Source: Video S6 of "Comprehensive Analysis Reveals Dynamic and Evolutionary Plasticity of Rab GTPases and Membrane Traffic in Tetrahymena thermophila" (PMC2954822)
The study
The authors catalogue the Rab proteins (small GTPases that regulate membrane traffic) of this single-celled organism, compare them with those of other species, and film GFP-tagged versions one by one in living cells. A cell is about 50 × 20 µm, with a feeding cavity (oral apparatus) at the anterior and a site of waste egestion (cytoproct) at the posterior.

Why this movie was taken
It is part of the localization survey and shows TtRab11B, named after its human counterpart. Green is TtRab11B fused to monomeric GFP, expressed from a cadmium-inducible promoter, typically induced for 2 h in S medium. Cells are alive and immobilized in a polymer solution or gel. Single green channel, one panel, 50 frames, collected at 2 frames per second (0.5 s apart) and played at 4× speed. No clock, scale bar or orientation label is visible in the two frames supplied; the exact microscope and focal plane for this movie are not stated.

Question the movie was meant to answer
Where in the cell is TtRab11B found, and do the labelled structures move, and if so how?

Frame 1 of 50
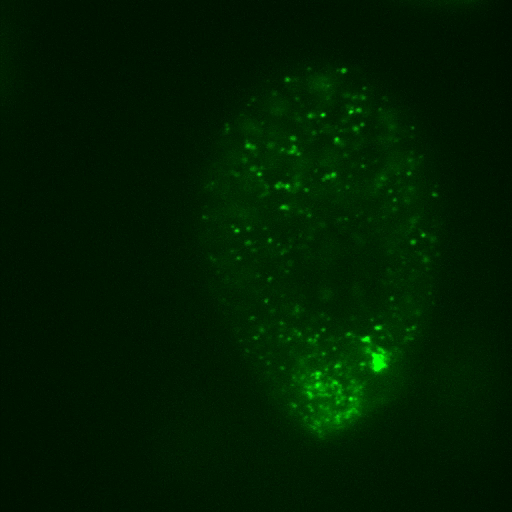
Tetrahymena feeds by sweeping particles into its oral apparatus, where membrane is delivered to build phagosomes. The phagosomes mature as they travel through the cytoplasm, then fuse at the cytoproct to expel waste. In ciliates such as *Paramecium*, membrane retrieved from spent vacuoles returns to the feeding site as small vesicles, so endocytosis, recycling and egestion are linked. Rabs switch between a GTP-bound, membrane-attached form and a GDP-bound form that can be extracted into the cytosol, and in animal cells Rab11 marks recycling endosomes. The movie asks which compartments carry TtRab11B and whether they move.

Here most of the visible GFP-TtRab11B sits on membranes: the cell holds many discrete puncta, probably small vesicles or endosomes, over a weak cytosolic haze. The distribution is polarized. Puncta are scattered through the broad half but crowd into a dense field at the tapered pole, and beside that field lies one intense, irregular mass, perhaps clustered vesicles or an overexpression aggregate. Few puncta occupy a large central region, possibly the macronucleus. The crowded pole could be the oral region or the cytoproct; Tetrahymena often narrows anteriorly, but shape alone cannot settle it. One frame cannot show whether these puncta travel, jiggle or stay docked.

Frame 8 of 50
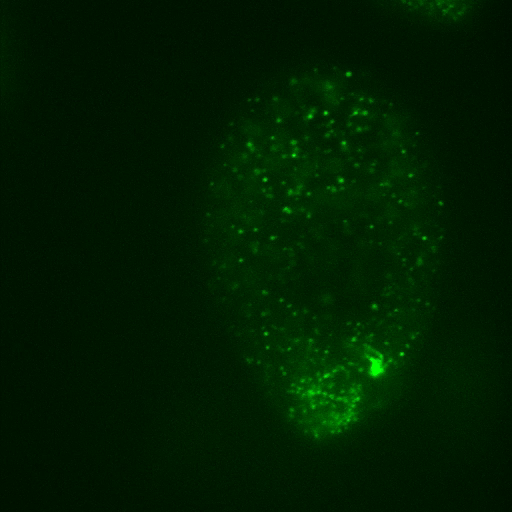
TtRab11B compartments are mobile, but not uniformly. Many puncta in the broad half keep roughly the same neighbours over these 3.5 s, shifting slightly with the cell as if tethered or confined. Two bright puncta beside the mass behave differently. One stays about 3 µm from the mass for the first second, then leaves toward the cell centre over about 2 s at roughly 2 µm/s (if the cell is 50 µm long). The other arcs about 4 µm toward the cell's side, fastest in the first second, and at first bears a thin process about 3 µm long, probably a membrane tubule. Both outrun the slight drift of the cell, so motor-driven transport along microtubules is likely.

The mass itself stays put and carries short strands from the start, perhaps tubules or vesicles in file along a fibre; one briefly runs through the punctum that later departs. This makes an inert aggregate less likely and suggests a hub where TtRab11B membranes gather or depart. In the crowded pole, puncta rearrange, some now lined up in short rows, yet the field holds its position. Individual puncta there cannot be followed, and oral region versus cytoproct remains unsettled.

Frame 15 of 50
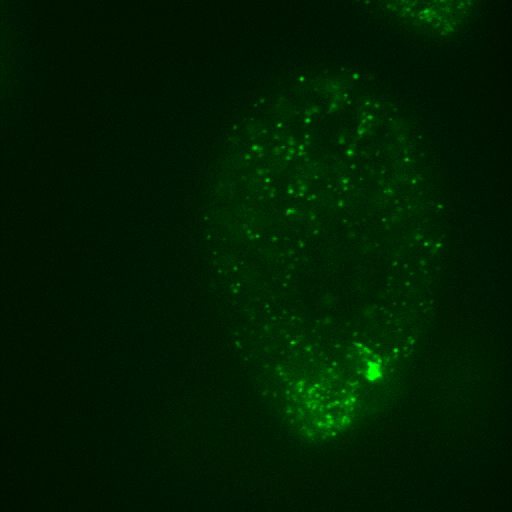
TtRab11B membranes are now organised along a definite path at the bright mass. The two short strands resolve within about 1 s into one curved strand, roughly 4 µm long if the cell is about 50 µm, pointing toward the cell interior. It persists to the end of this interval, looking more beaded at the last time point. That favours vesicles or a tubule held along a path, probably a microtubule bundle, though direction of traffic along it cannot be read. A fibre entering the cytoplasm from a subterminal site would suit the oral apparatus, whose deep fibre guides new phagosomes in *Tetrahymena*, but this remains a guess.

Near the end of the broad half, puncta part over about 3 s to leave a round, unlabelled space about 4 µm across. A vacuole is probably swelling there and pushing them aside; the contractile vacuole and a food vacuole are both candidates. Most other larger puncta in this half keep their neighbours, supporting confinement.

In the crowded pole the short rows dissolve as puncta rearrange, yet the field keeps its place, so these compartments are probably retained locally rather than rigidly docked.

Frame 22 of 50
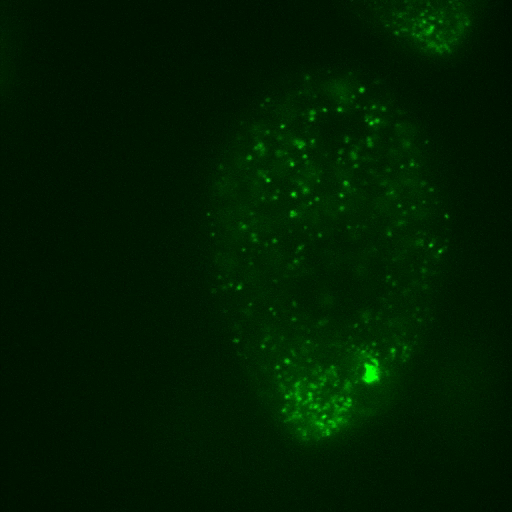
The long TtRab11B strand at the bright mass is short-lived. It stays continuous for about the first 1.5 s, then its outer part fades, and by the end a short hook remains on the mass with a loose fan of tiny puncta where the strand had run. A membrane tubule may have broken into vesicles, or vesicles in file may have dispersed. The cell is turning slightly, so part of the strand could also have left focus. A microtubule bundle could persist beneath, but its TtRab11B load changes within seconds. The mass barely changes, as expected of a stable hub with a dynamic fringe.

In the broad half, the round space near the cell end is now fully open, about 4.5 µm across, and holds that size with several puncta set along its edge. This supports a swollen vacuole; its membrane shows no continuous TtRab11B rim. Many other large puncta mainly shift with the cell.

Puncta in the crowded pole reshuffle without spreading. A neighbouring cell coming further into view also has densely packed puncta at its visible end, suggesting that such crowding is not peculiar to one cell.

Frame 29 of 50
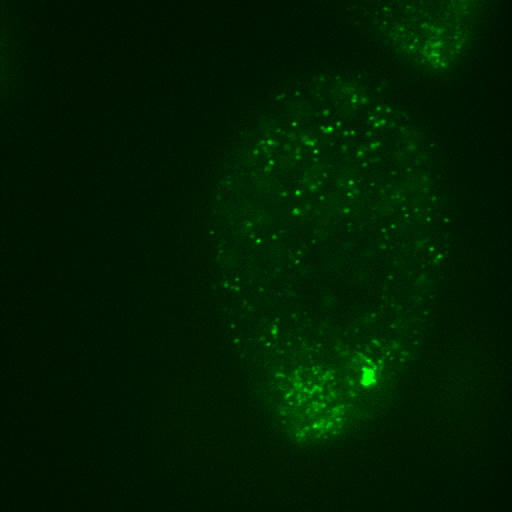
The contractile vacuole appears to empty, which gives the cell its orientation. Within the first 0.5 s the open space in the broad half collapses, and puncta on its outer rim jump inward by about 1 µm while deeper ones barely shift. Slow filling over several seconds followed by emptying in one step is how a contractile vacuole expels water; refocusing would have changed the surrounding puncta too. In *Tetrahymena* the contractile vacuole pores and cytoproct lie near the posterior end, and the oral apparatus near the anterior (PMC10565251). The broad half is therefore posterior, the crowded pole anterior, and the subterminal hub most likely the oral apparatus. TtRab11B puncta near the vacuole are moved by it, so not every displacement there is transport.

The hub is extending TtRab11B membrane on its fringe again. Over the last 1.5–2 s the remaining hook lengthens into short strands pointing into the cytoplasm, along much the same direction as before. This favours a persistent route, probably microtubules leaving the oral region, that vesicles or tubules occupy intermittently. Refocusing as the cell turns could contribute, and the direction of traffic remains unread.

The crowded anterior again forms short rows without dispersing, supporting local retention.

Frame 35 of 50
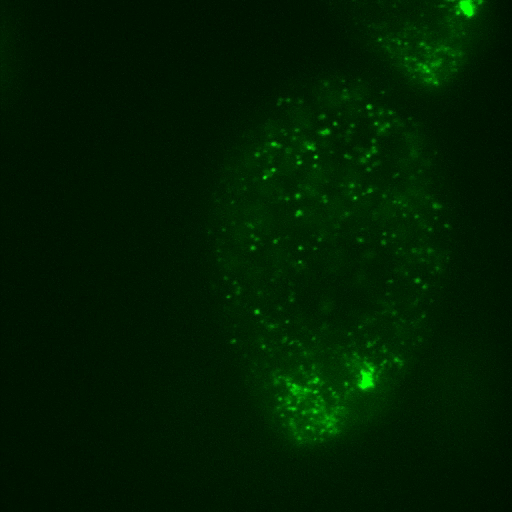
The bright TtRab11B hub now looks like a regular feature of cell organisation. As the neighbouring cell moves further into view, it brings in its own intense mass, also beside a crowded, tapered pole. In both cells the mass lies roughly 12 µm from the tip, if the main cell is about 50 µm long. A chance overexpression aggregate would be unlikely to take the same place twice. Since the vacuole marks the other end of the main cell as posterior, this shared anterior, subterminal place fits the oral apparatus far better than the cytoproct.

In the main cell, the hub's short strands weaken while puncta gather around them as a loose fan, so its fringe reorganises again while the core stays put.

In the posterior half, most puncta still keep their neighbours, although one near the end shifts about 2 µm within 1–1.5 s and then stops, suggesting brief movement followed by recapture or confinement. Puncta also begin to clear from the emptied vacuole's region, as expected if it has started to refill. The crowded anterior keeps reshuffling in place.

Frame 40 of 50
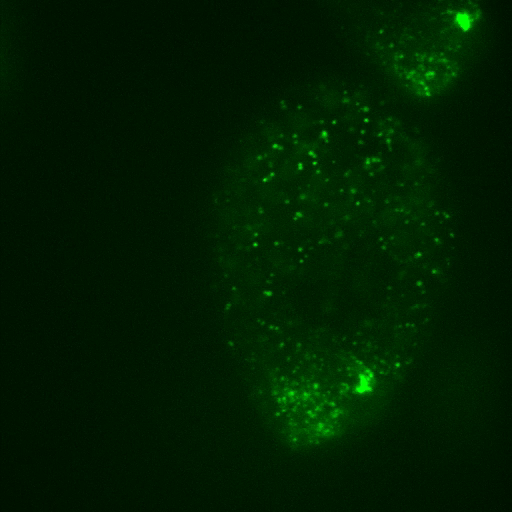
The hub is extending TtRab11B membrane along its fringe again. Over about the first second, the loose fan resolves into fine strands, and one then remains, reaching toward the cell interior while the bright core holds its place. It follows nearly the same direction as the earlier strands but is fainter and shorter than the first long one. This strengthens the case for a lasting route from the oral region, probably microtubules, that vesicles or tubules load to different degrees. The neighbouring cell's mass now shows a thin extension too, so the fringe may be part of the same organised site in both cells.

In the posterior half, the contractile vacuole has largely refilled, reopening an unlabelled space about 4 µm across. Puncta at its margins are rearranged as it swells: a few line up in a slanting chain and then draw into a compact cluster, while others form a short file on another side. The expanding vacuole is the simplest cause, though some puncta may be tethered to it. Most surrounding puncta keep their neighbours, so this is a local event. The crowded anterior reshuffles without dispersing.

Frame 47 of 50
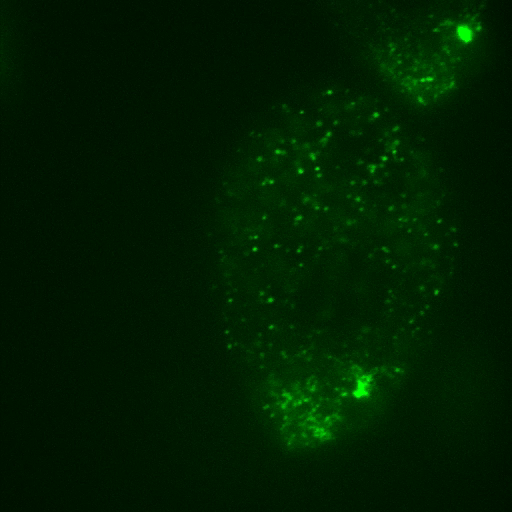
The hub keeps its core but redirects its TtRab11B fringe. The strand reaching inward loses definition within about 1 s and returns only briefly and faintly. A second thin file joins the hub to a punctum about 5 µm away, near the cell's side. It is clearest 1–3 s into the interval and fainter at the end, while that punctum hardly moves. The oral hub probably serves more than one route, with vesicles or a tubule occupying each briefly, although slight focus changes could make strands come and go. Direction of traffic is still unread.

In the posterior half, the contractile vacuole stays wide open, and the puncta around it mostly hold their places. The compact cluster at its edge opens after about 1.5 s into a slanting row along the margin, so these puncta were gathered only temporarily. One punctum at the margin keeps a thin tail, about 1.5 µm long, for several seconds, probably a membrane tubule. Most others keep their neighbours. Anterior puncta form short, net-like rows without spreading, again suggesting local retention.

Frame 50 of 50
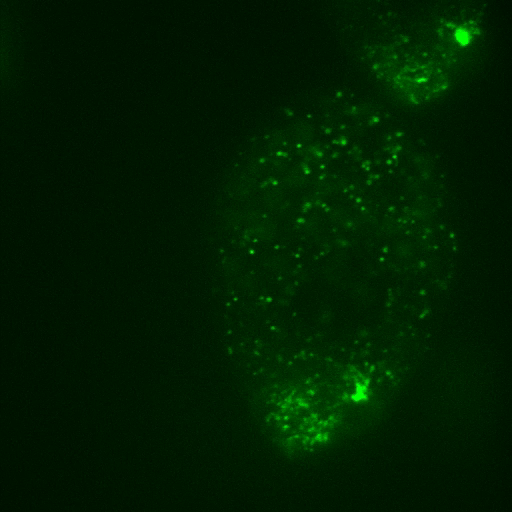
The contractile vacuole empties for a second time. In the first 0.5 s its space collapses again, 12.5 s after the previous collapse, and the slanting row of puncta on its margin closes into one compact spot as neighbouring rim puncta move inward. This gathering and opening therefore follows the vacuole's cycle rather than fusion or transport, and the repeat confirms that the broad half is posterior. Most other puncta drift with the cell.

The oral hub unloads its side route while its core stays put. The file joining the hub to the lateral punctum is still recognisable at 0.5 s, then breaks up, leaving a loose fan of short strands and separate puncta, so occupancy again lasts only seconds. In the crowded anterior, the net-like rows give way to more separate puncta within the same territory.

Overall, TtRab11B marks mostly confined puncta, a restless anterior field and a stable subterminal hub with intermittent strands. This fits polarized traffic at the oral apparatus, though no oral marker is shown and the movie does not prove recycling.

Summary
Tetrahymena* keeps TtRab11B on spatially distinct membrane populations that differ in mobility. From the start (0 s), puncta scatter through the broad half, crowd at the tapered pole and gather in one intense subterminal mass. Over 24.5 s this layout persists while the cell drifts and turns by roughly 10°, carrying the hub about 5 µm (assuming a 50 µm cell). A vacuole in the broad half opens to about 4.5 µm over several seconds, collapses within 0.5 s (10.5–11 s), refills and collapses again (23–23.5 s). This is contractile-vacuole behaviour, so the broad half is posterior, the crowded pole anterior, and the hub most likely the oral apparatus. Most posterior puncta keep their neighbours; those around the vacuole are pushed apart and drawn in with its cycle. One punctum left the hub's fringe at about 2 µm/s before 3.5 s, while another, bearing a thin process, moved about 4 µm to the side. The hub's core stays compact, but its fringe changes within seconds: a 4 µm inward strand at about 4.5–8.5 s, shorter strands at 12–19.5 s, a side file at about 20.5–23.5 s. Anterior puncta reshuffle between dots and short rows without spreading. Rab11 marks recycling endosomes in animal cells; recycling here, and microtubule tracks, remain inferences.

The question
Largely answered. TtRab11B lies on cytoplasmic puncta, in a dense anterior field and at a hub roughly 12 µm from the anterior tip (frames 1–50). The hub fits the oral apparatus: the vacuole cycle (frames 22–23, 47–48) marks the other end as posterior, where contractile vacuole pores and cytoproct lie (PMC10565251). Its compartments move in different ways: most posterior puncta are confined and drift with the cell, anterior puncta rearrange locally, and hub strands come and go (frames 15, 22, 29, 40, 47–50). Directed travel is clear for only two puncta (frames 1–8). At 0.5 s per frame in a single plane, crowded puncta cannot be tracked, and turning or refocusing could mimic some strand changes. Without an oral marker, the exact oral structure is unknown.

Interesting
1. Two cells place a hub about 12 µm from a crowded, tapered pole (frames 35–50). It is probably a docking or recycling site at the oral apparatus rather than a chance aggregate; I am fairly confident, with only two overexpressing cells. Test: tag TtRab11B at its own locus, label oral structures, and feed fluorescent particles to see whether the hub supplies new phagosomes.

2. Hub strands recur along similar inward paths, but only one reaches 4 µm brightly (frames 9–18); later ones are shorter or fainter (frames 26–40). A lasting fibre may be loaded intermittently, by vesicles or by a tubule. I am fairly sure that strands recur, unsure about the track. Test: fast volumetric imaging with labelled microtubules, then nocodazole; photoactivate the hub to read traffic direction.

3. The anterior field alternates between puncta and short rows without dispersing (frames 29, 40, 50), and its pattern changes faster than that of the posterior puncta. Cortical rows could hold vesicles locally, or tubules could form briefly. Retention is well supported; its cause is a guess. Test: co-image basal bodies, photobleach the field to measure exchange, and compare GTP-locked and GDP-locked TtRab11B.

